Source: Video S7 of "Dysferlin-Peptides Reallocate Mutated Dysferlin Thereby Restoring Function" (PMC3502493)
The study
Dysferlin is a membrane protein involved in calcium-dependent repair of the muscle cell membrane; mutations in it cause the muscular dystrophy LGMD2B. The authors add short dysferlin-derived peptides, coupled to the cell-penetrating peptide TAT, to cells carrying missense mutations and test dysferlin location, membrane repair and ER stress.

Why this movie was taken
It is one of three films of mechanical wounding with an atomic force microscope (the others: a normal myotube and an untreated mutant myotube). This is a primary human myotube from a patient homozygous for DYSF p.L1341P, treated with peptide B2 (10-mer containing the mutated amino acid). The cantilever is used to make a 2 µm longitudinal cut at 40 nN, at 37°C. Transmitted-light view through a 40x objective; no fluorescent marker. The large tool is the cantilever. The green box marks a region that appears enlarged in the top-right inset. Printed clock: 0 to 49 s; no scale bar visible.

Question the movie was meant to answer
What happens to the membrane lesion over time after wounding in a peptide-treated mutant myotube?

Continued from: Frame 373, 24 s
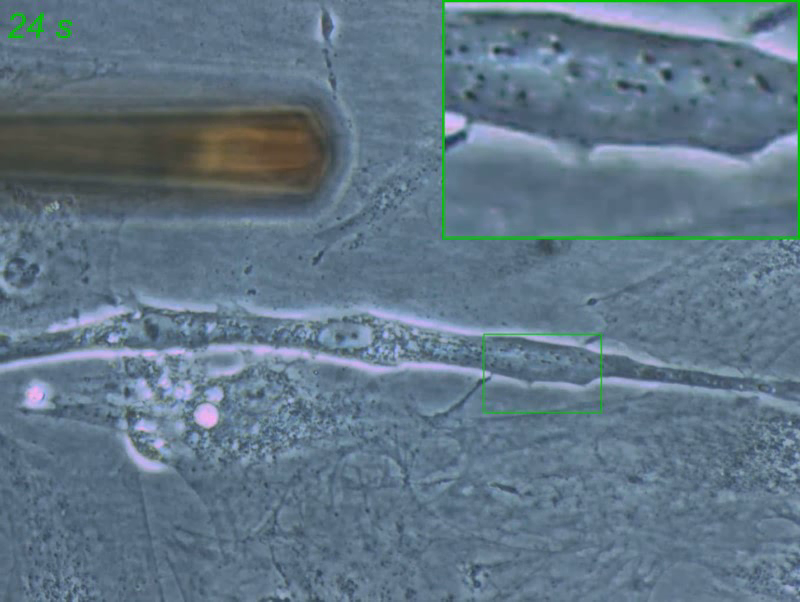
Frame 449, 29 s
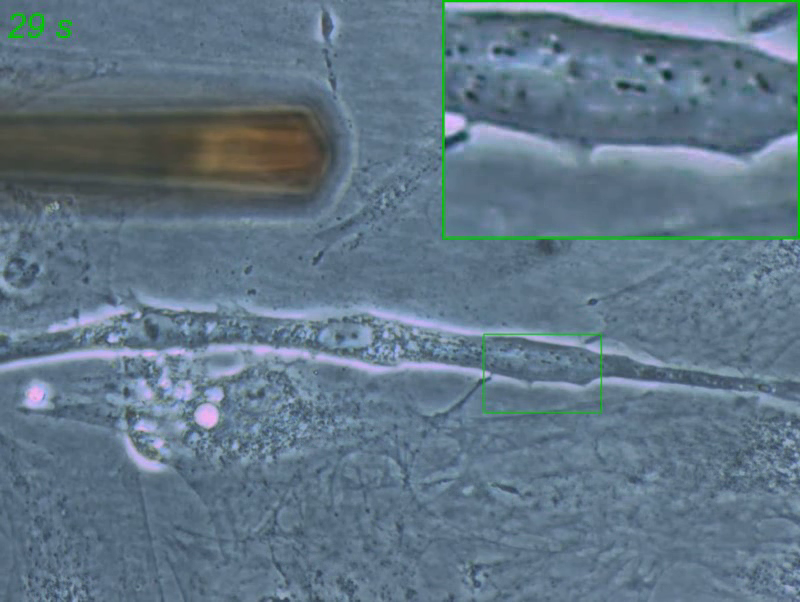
The myotube shows no visible change over these five seconds, so the closed appearance of the lesion now lasts to about twenty-three seconds after the probable cut. No elongated pale patch returns near the lower flank of the boxed segment, the dark granules keep their arrangement, and the scalloped edge and thin process keep their shape. Small differences in cytoplasmic texture are within compression flicker.

A slowly leaking sarcolemma would load the cytosol with calcium and probably cause delayed contraction or blebbing, so each quiet interval makes a large persistent leak less likely. A very small leak could still be balanced by calcium pumps and exchangers. The stability therefore supports lasting closure, but it reveals nothing new about how the lesion closed or about the part played by peptide B2.

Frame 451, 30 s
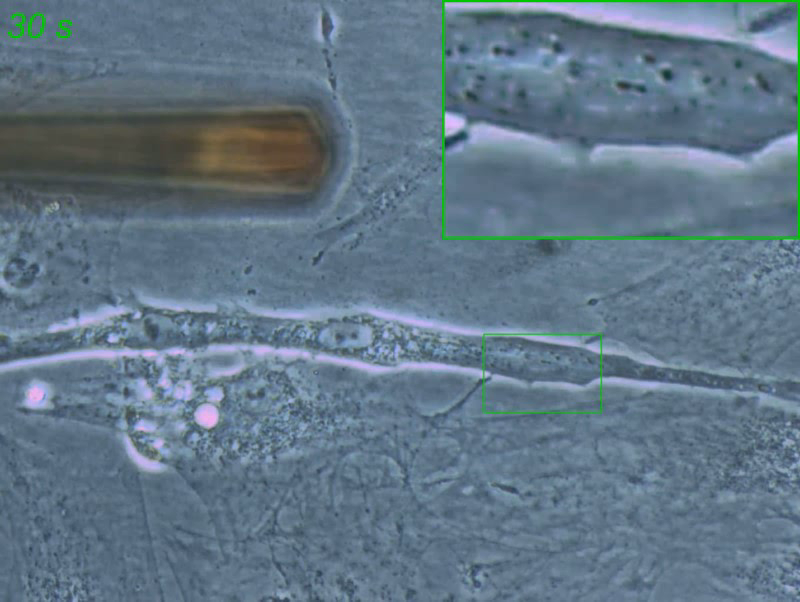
The myotube shows no measurable change in this moment, so the lesion still looks closed about twenty-four seconds after the probable cut. A short, faint pale streak near the lower flank of the boxed segment stands out beside the former lesion, but it lies toward the thicker part from it and was already there before the cantilever touched the cell. It is therefore part of the cell's normal texture, not a reopening slit. At the lesion itself about a fifth of the early contrast remains, barely above the surrounding variation.

That remnant could be a shallow dent or thinned cytoplasm beneath a resealed membrane, since the cortex is known to recover more slowly than the bilayer. The dark granules and scalloped edge hold their places and the flanks neither contract nor bleb, which still argues against a large persistent leak. The role of peptide B2 remains untested here.

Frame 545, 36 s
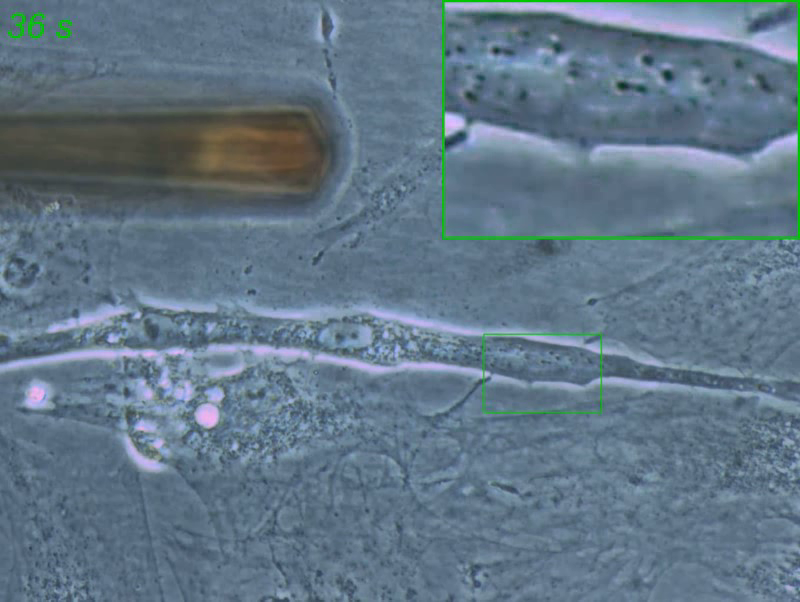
The myotube keeps its lesion closed to about thirty seconds after the probable cut, and it comes closer to its state before wounding. What little contrast remained at the lesion near the lower flank of the boxed segment declines a little further, and the dark granules that had been pushed marginally away from it are back at about their original distance from it. The granules look at least as crisp as before, so defocus is an unlikely reason. A shallow dent or displaced cytoplasm relaxing as the cortex recovers would explain both.

The faint pale streak beside the lesion, present before the cut, is merely less distinct, so it gives no support to a reopening slit. The scalloped edge keeps its contour and the thin continuation its calibre, so the segment is neither contracting nor noticeably swelling. Beneath the surface, a rebuilt cortex may now be supporting the patched membrane, but this view cannot show it. The course fits durable closure, while bilayer sealing and the contribution of peptide B2 remain unproven.

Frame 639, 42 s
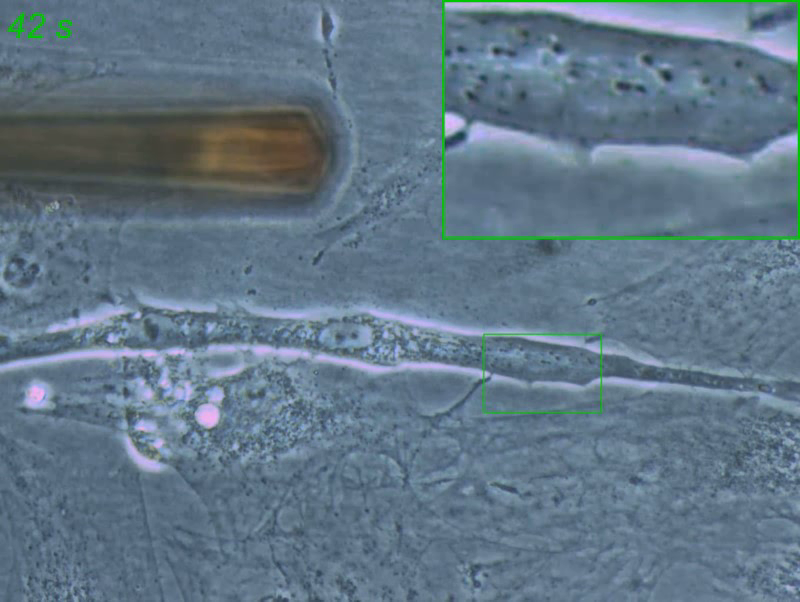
The myotube does not visibly change over these six seconds, so the lesion still looks closed about thirty-six seconds after the probable cut. No elongated pale patch returns near the lower flank of the boxed segment; the contrast there is now only about an eighth of its early value, close to ordinary variation in the cytoplasm. The paired dark granules keep their arrangement and the scalloped edge its contour. The segment is neither shortening nor noticeably swelling, so its adhesions and internal support appear to hold.

Any surplus membrane added during repair would be remodelled later: in other wounded cells, patches are trimmed by endocytosis or shedding over minutes, longer than this film runs. The very slow decline of the last trace, after a main fading that took more than ten seconds, looks like the end of one continuous recovery rather than a new phase. It fits durable closure, but it does not show whether the bilayer is sealed or whether peptide B2 was responsible.

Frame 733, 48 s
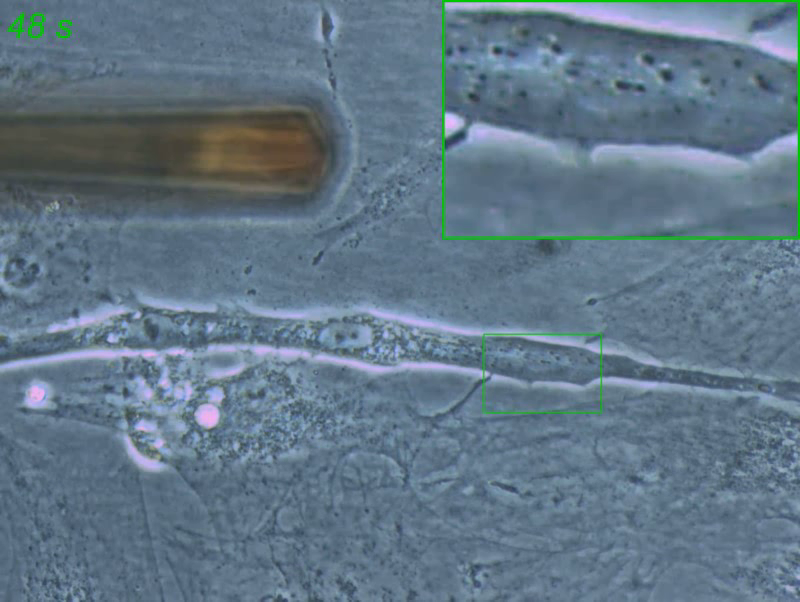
The myotube ends the film with its lesion still looking closed, roughly forty-two seconds after the probable cut. No elongated pale patch reappears near the lower flank of the boxed segment, where only about a tenth of the early contrast remains. The paired dark granules, scalloped edge and thin continuation keep their arrangement.

Over the whole film, the probable slit in this peptide-treated mutant myotube lost half its contrast about eight seconds after the cut and three quarters within about eighteen, and did not reopen, while the cell neither contracted nor blebbed. This is what resealing by calcium-driven vesicle fusion could look like, and it would be consistent with some L1341P dysferlin reaching the sarcolemma. In the film of the untreated mutant, the pale spot left in the probed cell instead enlarged and was still present at 152 s. That contrast favours a benefit of B2, but it compares one wound in each of two cells, and small wounds can also close through annexins, MG53 or membrane tension without dysferlin. Repeated wounds and a tracer dye would be needed to credit the peptide and to prove that the bilayer sealed.

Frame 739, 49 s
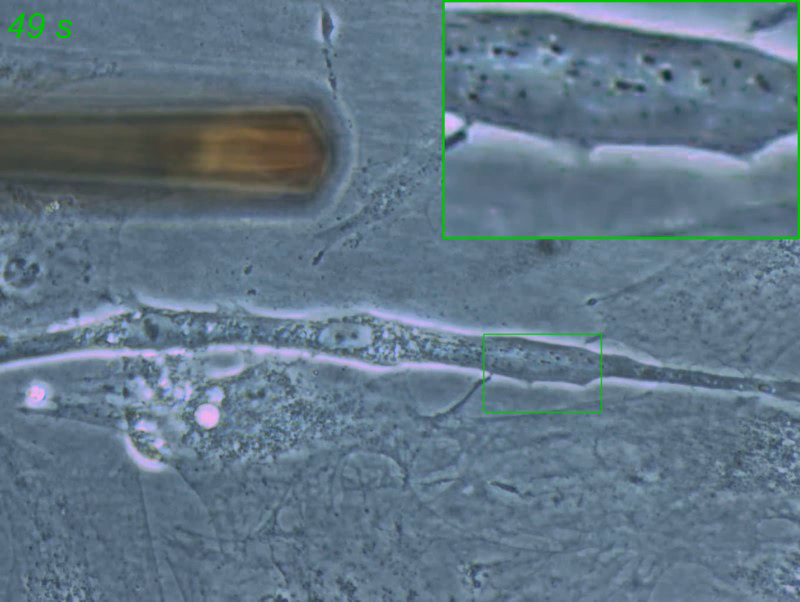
The myotube does not visibly change in this last second, so the lesion still looks closed about forty-three seconds after the probable cut. No elongated pale patch returns near the lower flank of the boxed segment, and the paired dark granules and scalloped edge keep their places. Fine cytoplasmic texture softens slightly, but so does the background beside the cell, so this is compression rather than organelle movement.

The steady shape suggests that adhesions and the remaining cortex still carry the cell's tension, and that any calcium still entering is too little, or too well buffered and pumped out, to trigger contraction. One more quiet second adds almost nothing to the case for a sealed bilayer, and slow consequences of a small leak, such as delayed swelling or death, could appear only after filming stopped. The film ends with apparent closure, and the contribution of peptide B2 still rests on the untreated mutant myotube.

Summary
The sarcolemma separates millimolar external calcium from a cytosol near 100 nM. When it tears, entering calcium normally drives vesicles and repair proteins, including dysferlin, to patch the breach. From 0 to 4 s this L1341P myotube treated with peptide B2 was intact. At about 4 s the cantilever came over the boxed segment, and from the end of the clock's fifth second to about 6 s its tip advanced in small steps along the cell axis, probably making the cut. When the probe withdrew, still at 6 s, it left a bright, elongated patch on the tip's track, near the lower flank, where the cytoplasm had been uniformly dark before contact. This is probably the lesion. It was little changed at 7 s, then faded gradually: it kept nearly two thirds of its contrast at 12 s, fell to half its 7 s value at about 14 s, to about a third by 18 s and to about a tenth by 49 s, and never brightened again. Granules that the tip had pushed very slightly away from the lesion were back by about 36 s. The myotube neither contracted, blebbed nor visibly lost cytoplasm. The damage therefore stayed local and the visible wound closed, probably by membrane resealing with refilling of the cytoplasm and cortex beneath.

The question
The movie answers the question partly. The visible lesion shrinks and disappears: it is absent at 0 s, present at 6 s where the tip had stood, half faded about 8 s after the cut, hard to see by about 18 to 21 s, and close to background from about 36 s. Other pale areas in the segment kept their brightness and the probe was well clear from 7 s, so neither focus nor shadow explains the loss. In the untreated mutant film, the spot left after probing did the opposite: it enlarged until about 24 s and was still present at 152 s. The difference is in the direction expected if B2 helps repair, but each film shows one wound in one cell, and the untreated wound was rounder and lay in a flatter cell. Without a tracer dye or calcium signal, the movie does not prove that the bilayer sealed, and it cannot show that dysferlin did it. Repeated wounds with and without B2 in FM dye are needed.

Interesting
1. The dark granules beside the wound were pushed aside by less than a tenth of the tip's travel, while the segment widened by one to two percent. The granules drifted back over about 30 s, more slowly than the patch lost its first half. No large organelles gathered at the wound. Part of the late fading may therefore be a dent relaxing as the cortex recovers, with any membrane patch made by vesicles too small to resolve. The displacement is measured but near the limit of the image; the mechanism is a guess. Labelled actin, lysosomes and annexin, filmed with FM dye in normal and low calcium, would test it.

2. A fine process that met the upper flank of the boxed segment at 0 s pulled away from it between about 19 and 22 s and stayed away. Direct release by the probe is unlikely, because the gap opened more than ten seconds after the probe left. It could be a filopodium or a neighbour's process that was already retracting, or one responding late to the wound. Confidence is high for the separation and low for the cause. A membrane label, mock contact without cutting and calcium imaging would help.

3. The spread cell beside the myotube contains large refractile round bodies, and similar bright bodies lie in a row inside a cell of the untreated mutant film. They could be lipid droplets, which would be notable because fat replaces muscle in dysferlin deficiency, or vacuoles in stressed cells. Confidence is low. A neutral-lipid stain, PDGFRα and desmin labelling, and a viability dye would distinguish these.

